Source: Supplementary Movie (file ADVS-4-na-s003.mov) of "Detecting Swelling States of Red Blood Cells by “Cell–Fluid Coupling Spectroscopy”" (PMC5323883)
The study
The authors hold single human red blood cells from a healthy donor in a holographic optical tweezer array, move the traps periodically, and use a nearby trapped bead to sense the fluid around the cell. Cells are in isotonic PBS-based medium or in media diluted with water (hypotonic).

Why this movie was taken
It is an example of a cell shaking experiment. The paper supplies such movies for isotonic and hypotonic cells; which medium this file shows is unsure. It appears to be bright field, without fluorescent markers. The larger object is the cell, held by a line of three 1064 nm beams 3 µm apart. The line is rotated in three discrete steps about the first beam, by up to 50°, at 2.14 Hz. The small round object is a 1.76 µm silica detector bead, held by a separate 532 nm beam about 2.5 µm from the cell. Single panel. Recording was at 50 frames per second; playback speed is not stated. No scale bar or clock is visible.

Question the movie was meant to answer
What do the cell and the bead each do while the cell's traps are moved periodically?

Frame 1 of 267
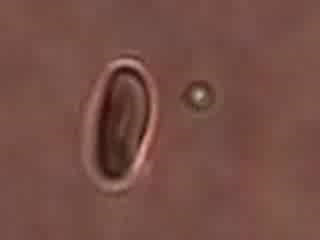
The red cell is being held on its side as a passive elastic body. It is a bag of concentrated haemoglobin with no nucleus, enclosed by a lipid bilayer pinned to a spectrin-actin skeleton. Its excess membrane area normally allows a biconcave disc that bends and shears through capillaries without its membrane stretching much. Haemoglobin's higher refractive index draws the cell into the three laser foci, so a disc tends to stand with its plane along the beams. That probably explains the narrow, elongated outline here, about twice as long as wide, with a smooth, unbroken rim and a faint paler streak inside. One flank is slightly flattened, which may reflect a tilted disc or trap forces on a soft membrane. This view does not settle whether the cell is isotonic or swollen by dilute medium, although it is clearly not a sphere.

The silica bead sits free of the cell, beside one half of its length, in its own trap. When the trap line rotates, the cell should be dragged after it, pushing fluid that could nudge the bead against its optical spring. At this scale viscosity dominates, so bead motion would report local flow almost immediately. A single frame shows no motion yet, only the intact cell and its neighbouring sensor.

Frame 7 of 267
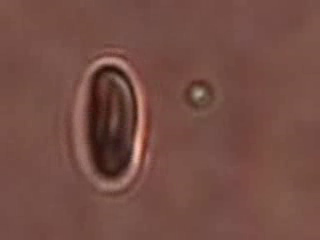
The red cell is now being turned by its traps, first toward the bead and then back. The end nearer the bead leans in over the first few frames, pauses, then retreats past its starting orientation until the cell stands almost upright, about 17° from the lean. The opposite end shifts about a quarter as far and the other way, so the cell turns about a point some way in from that end, consistent with a pivot at the first beam. The return spans at least two frames rather than one jump. Probably each trap step pulls the haemoglobin-rich cell toward new foci, while viscous drag slows its arrival.

The cell turns largely as a unit, keeping its length, although the flattened flank facing the bead becomes less oblique as it rights itself. That could be the spectrin-supported membrane relaxing, or a changed tilt of the disc.

The bead moves slightly too. While the cell rights itself the bead is carried about 0.1 µm, roughly a twentieth of its diameter, parallel to the cell's length and away from the pivot end. That is the sense in which the cell is turning, so the fluid between them is probably swirling with the cell while the bead's trap holds it back. Swelling state remains unresolved.

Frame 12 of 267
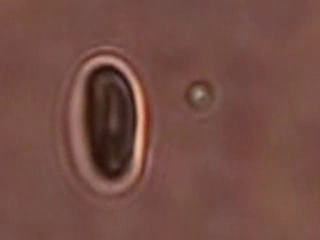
The red cell is finishing its swing and settling into a trap position, slowing as it arrives. It turns a little past upright, the end nearer the bead tipping away. Most of this comes in the first two or three frames, and the cell then almost stands still. Such a decelerating approach is what an overdamped body should do: the optical pull weakens as the haemoglobin-rich cell nears the foci, while viscous drag leaves no inertia to overshoot.

The opposite end shifts slightly the other way, about a third as far, so the cell turns about a point inside itself, roughly a quarter of its length in from that end. A first beam seated a little inside the cell would give this. The body also broadens by a few per cent and darkens, and the flank facing the bead becomes straighter. Elastic recovery of the spectrin-supported membrane could do this, since red cell membranes in other work relax in about 100 to 300 ms (PMC7303906), but a small roll or focus change of the disc would look similar.

The bead drifts back by a few hundredths of a micrometre, as expected when its trap recentres it and little fluid is being displaced.

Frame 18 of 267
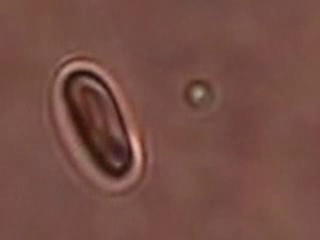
The red cell is being pulled into the next trap position after a pause, its bead-side end swinging farther from the bead. It sits still for about three frames, turns abruptly over the next two, then slows to a near stop by frame 18, roughly 20° farther round. This fits a discrete trap step followed by viscous-limited catch-up. In the first moving frame the whole cell slides about half a micrometre away from the bead. It then turns, and by the end the near end has travelled about 2 µm while the far end has moved about a quarter as far the other way, so the net turn is again about a point inside the far end.

As the turn begins, the interior suddenly pales and the body looks narrower, then a streak partly returns. Haemoglobin cannot have left so quickly; the disc probably rolls or shifts in depth before the foci recapture it. The bead-facing flank briefly dips inward near the pivot, which could be the soft spectrin-backed membrane bending or the disc's dimple coming into view.

In that first moving frame the bead jumps about 0.06 µm toward the retreating cell and is back one frame later. Fluid drawn after the cell would do this, with the bead's trap restoring it within about 20 ms.

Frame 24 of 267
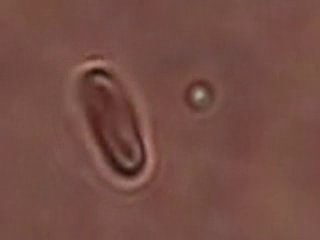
The red cell rests in its trap position for about five frames, then is pulled sideways toward the bead as the next trap step begins. During the rest its orientation holds to within about a degree, so optical pull and membrane elasticity are probably balanced. Its interior still darkens and its body broadens by 2 or 3 per cent over the first frames, so the cell finishes settling after it has stopped turning, either by slow membrane relaxation or by seating in depth. At 50 frames per second, the roughly eight frames since the last turn match one third of a 2.14 Hz cycle, so this is probably the return step.

In the first moving frame, the bead-side end shifts by about a micrometre and the pivot end by about 0.6 µm in the same direction, while the long axis turns only a few degrees. This start is mostly translation, so a fixed pivot does not describe it. The cell also pales and narrows, as at the previous turn. The repeat favours a disc that briefly rolls or shifts in depth when its foci jump, and the blurred flank at the bead-side end fits a tilt; motion blur may contribute.

The bead is pushed at once, by roughly 0.08 µm in this first frame, away from the approaching cell and toward its pivot-end side. The displaced fluid therefore reaches the sensor within a frame.

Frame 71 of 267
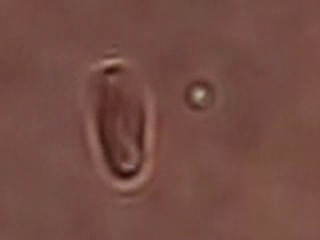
The red cell is repeating the same driven cycle about two periods on, with no change of length at the holds and no escape from its traps. It holds in turn at three orientations, tipped about 17° toward the bead, nearly upright and tipped about 25° away, then starts back toward the bead. This confirms the frame 24 guess of a return step, a single jump across the whole range.

Each orientation has its own outline: the bead-facing flank is oblique when the cell leans toward the bead and straight when upright. These shapes last through the holds and recur, so they are partly set by pose, through disc roll or trap forces on the elastic membrane. Reaching upright, however, the cell goes on broadening and darkening for several frames after the turn is over, so slower membrane recovery may add to this.

The cell pales during the second outward step, from upright to tipped away, and during the return; the first outward step keeps its contrast. On the return the bead-side end also blurs while the pivot end stays sharp, so the disc probably tilts in depth as its farther-travelling end lags the foci.

The bead answers each return. It is pushed away from the cell and then toward the pivot-end side by around 0.1 µm, and relaxes within a few frames. It is drawn toward the cell by rather less on outward steps.

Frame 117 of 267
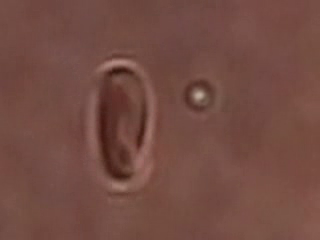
The red cell is still following its traps reversibly, with no lasting bend, stretch or loss of grip after about two more cycles. It again rests tipped toward the bead, then upright, then tipped away, with short turns between and one large return. It is broadest when upright and about 5 per cent narrower in the two tipped holds. Its length and angles recur, so the spectrin-supported membrane is behaving elastically. One thing has drifted: when tipped away, its interior is now about a third paler than in the first such hold, while the leaning hold has kept its contrast. A slow change in how the disc sits in that trap position, or in its shape there, could do this.

This return refines the tilt idea. In its early part the bead-side end fades while the pivot end stays crisp; by frame 117, nearly upright in mid-swing, the bead-side end has sharpened and the pivot end's bead-facing corner has blurred instead. The disc probably rocks in depth as its ends are recaptured at different times, though membrane bending or motion blur could contribute. That makes my frame 71 picture of a simply lagging far end incomplete.

The bead is again pushed about 0.06 µm on each return and recentres within a few frames, so its trap outweighs the cell-driven flow without hiding it.

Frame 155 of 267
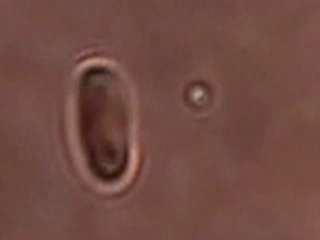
The red cell is still tracking its traps after another cycle and a half or so. It holds tipped away from the bead, returns in one large turn to lean toward it, steps upright and, by frame 155, is starting outward again. The leaning and upright holds restore their earlier outlines, with no leakage or lysis.

The tipped-away hold has changed. Its bead-facing flank now stays indented near the pivot end throughout the hold, by roughly a tenth of a micrometre, and more faintly when upright. At frame 18 that dip lasted only through the turn, and the first hold then had a smooth flank and a darker interior. The interior contrast in this pose has since fallen by nearly half. The disc may have settled gradually into a different roll or depth, bringing its dimple into view, or the membrane may be folding more under the trap forces; slow creep is not excluded. A concave flank suggests spare membrane area, which argues against extreme swelling but does not identify the medium.

As the outward turn starts, the bead-side end's flank fades while the pivot end stays sharp, as early in the return, supporting out-of-plane tilt beginning at the farther-travelling end. The bead is pushed about 0.07 µm on the return, and at frame 155 it sits slightly nearer the retreating cell, so its response reverses with the cell's direction.

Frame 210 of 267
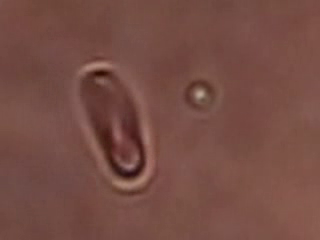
The red cell is being driven through the same deformation and orientation path cycle after cycle, now more than two cycles later, so its elastic response shows no visible fatigue or swelling over this stretch. It leans toward the bead, holds upright, tips away and begins its large return, regaining the outlines of the last few cycles, including the pivot-end dip when tipped away. The slow change in that pose has therefore levelled off. Two successive returns, about one period apart, pass through nearly the same pose, with the bead-side end faded and the pivot end sharp. That repeatability argues against random tumbling: the jump in the traps probably sets the out-of-plane tilt, with viscous drag and membrane elasticity shaping the recapture.

The bead answers every return in this stretch. In its first moving frames it sits about 0.07 to 0.09 µm from its resting place, or roughly a twentieth of its diameter, first away from the cell and then toward its pivot-end side, and it recentres within about three frames. During the holds it wanders by only about 0.02 µm. The cell is probably pushing fluid against it and around with the turn, with its trap as the restoring spring.

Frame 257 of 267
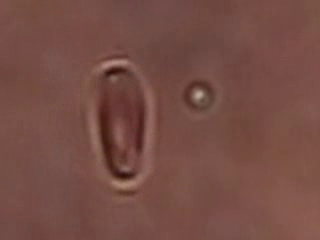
The red cell is being swept back toward the bead again, with no further visible change in this stretch. It rests leaning toward the bead, steps upright, tips away and then makes the long return, recovering the outlines of the preceding cycles, so the spectrin-backed membrane is behaving elastically rather than yielding.

Successive returns are caught at slightly different phases, giving a finer view of the swing. At frame 210 the cell is still tipped away with its bead-side end faded. Now it is nearly upright and pale throughout its middle. One cycle ago it was caught slightly further on, with that end restored and the pivot end's bead-facing corner faint. This supports the frame 117 idea that the two ends are recaptured in turn, probably by out-of-plane rocking, though bending is not excluded.

The bead's push also has a sequence. At the start of this return it is displaced mainly away from the cell; by frame 257 that part has largely relaxed and it is displaced toward the pivot-end side instead, each by about 0.05 µm. Fluid first driven ahead of the sideways-moving cell and then swirled round with its turn would do this. On outward steps in this stretch the bead moves the opposite way.

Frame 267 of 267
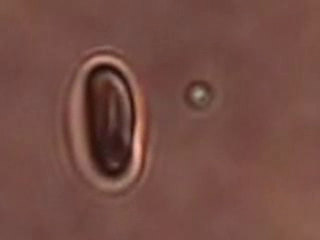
The red cell completes its return and starts another outward step without visible injury, showing that its shape depends on how the traps hold it as well as on which way it points. It reaches the lean toward the bead within two frames, regains its dark rim, rests briefly, then turns about 21° to nearly upright, slowing as it arrives. Its pivot end moves about a third as far as the bead-side end and the other way.

Mid-return at frame 257 and near upright at frame 267, the cell has almost the same in-plane orientation, yet it was narrow and pale then and is broad and dark now. Haemoglobin loss cannot reverse this fast, so the disc was probably rolled or displaced in depth and has been recaptured. The first outward step again keeps its contrast, unlike the second outward step and the return.

The bead relaxes from the return push and then, as the cell withdraws, shifts a few hundredths of a micrometre the opposite way, toward the cell and away from its pivot-end side, before recentring sideways. It therefore follows the cell's sense of turning in both directions. The cell's recovery does not reveal whether the medium is isotonic.

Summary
The red cell is a passive elastic body: concentrated haemoglobin gives the lasers their grip, and the spectrin-backed membrane resists lasting deformation. At 50 frames per second the movie lasts about 5.3 s. The cell repeats one cycle about every 23.3 frames (0.47 s), matching 2.14 Hz, with eleven returns from about frame 24 to frame 257. In each cycle it leans about 17° toward the bead, steps nearly upright, tips about 25° away, then returns in one long swing. The total turn is about 41° in two outward steps of about 21°, about a point roughly a quarter of the cell's length in from the end farther from the bead, although the second outward step and the return begin with a sideways slide. Each move slows on arrival, as expected when an optical pull works against viscous drag. The second outward step and the return briefly pale the cell, probably because the disc rolls or shifts in depth before recapture. Its length and angles recur in every cycle without lysis or escape, but the tipped-away hold changes over the first five or six cycles, becoming paler and gaining a dip in its flank, then stays so. The bead stays trapped and makes small, repeatable excursions with each swing.

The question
The movie answers this. The cell follows its traps through three holds and a large return for about eleven cycles. Frames 4, 12 and 18 show the three orientations, and frames 71 and 210 show the cell mid-return. The bead moves with the fluid the cell drives. On all eleven returns it is displaced by about 0.05 to 0.12 µm (typically 0.08 µm, a twentieth of its diameter), first away from the cell and then toward its pivot-end side, and relaxes within about three frames; during holds it wanders by only about 0.02 µm. On outward steps it moves the opposite way and somewhat less. So it is carried in the sense of the cell's turn and pulled back by its own trap. That flow carries the motion is inferred, but the excursions are brief and reverse with the cell, which a static optical effect of the trap positions would not do. A companion recording from the same study shows a similar sequence, somewhat smaller. The medium remains undetermined.

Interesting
1. The cell pales and narrows on the second outward step and on the return, but not on the first outward step, and its ends fade and recover in turn. This could mean out-of-plane rocking, with trap recapture depending on direction. I am fairly confident of the pattern, less of its cause. Side-view or holographic phase imaging would separate rocking from bending.

2. In the tipped-away hold the bead-facing flank is smooth in the first cycle but indented near the pivot end by about frame 135, and the interior contrast falls by nearly half, while the leaning hold does not change. The disc may gradually reseat in that pose, or the membrane may adapt to repeated loading or laser warming. Confidence in the change is moderate to good, in its cause low. Longer recordings at several osmolarities and laser powers would test it, since swelling should erase the indentation.

3. The cell's two recoveries have different speeds. Its angle settles with a time constant of about 15 to 30 ms, but on reaching upright its width and darkness go on rising with a time constant of roughly 70 ms. The turn is faster than the membrane relaxation of 100 to 300 ms reported elsewhere (PMC7303906), so drag and trap stiffness probably set it; the slower part could be membrane recovery or seating in depth. This is a guess, and the width fit is loose; high-speed tracking of normal and diamide-stiffened cells, at several trap powers, could test it.

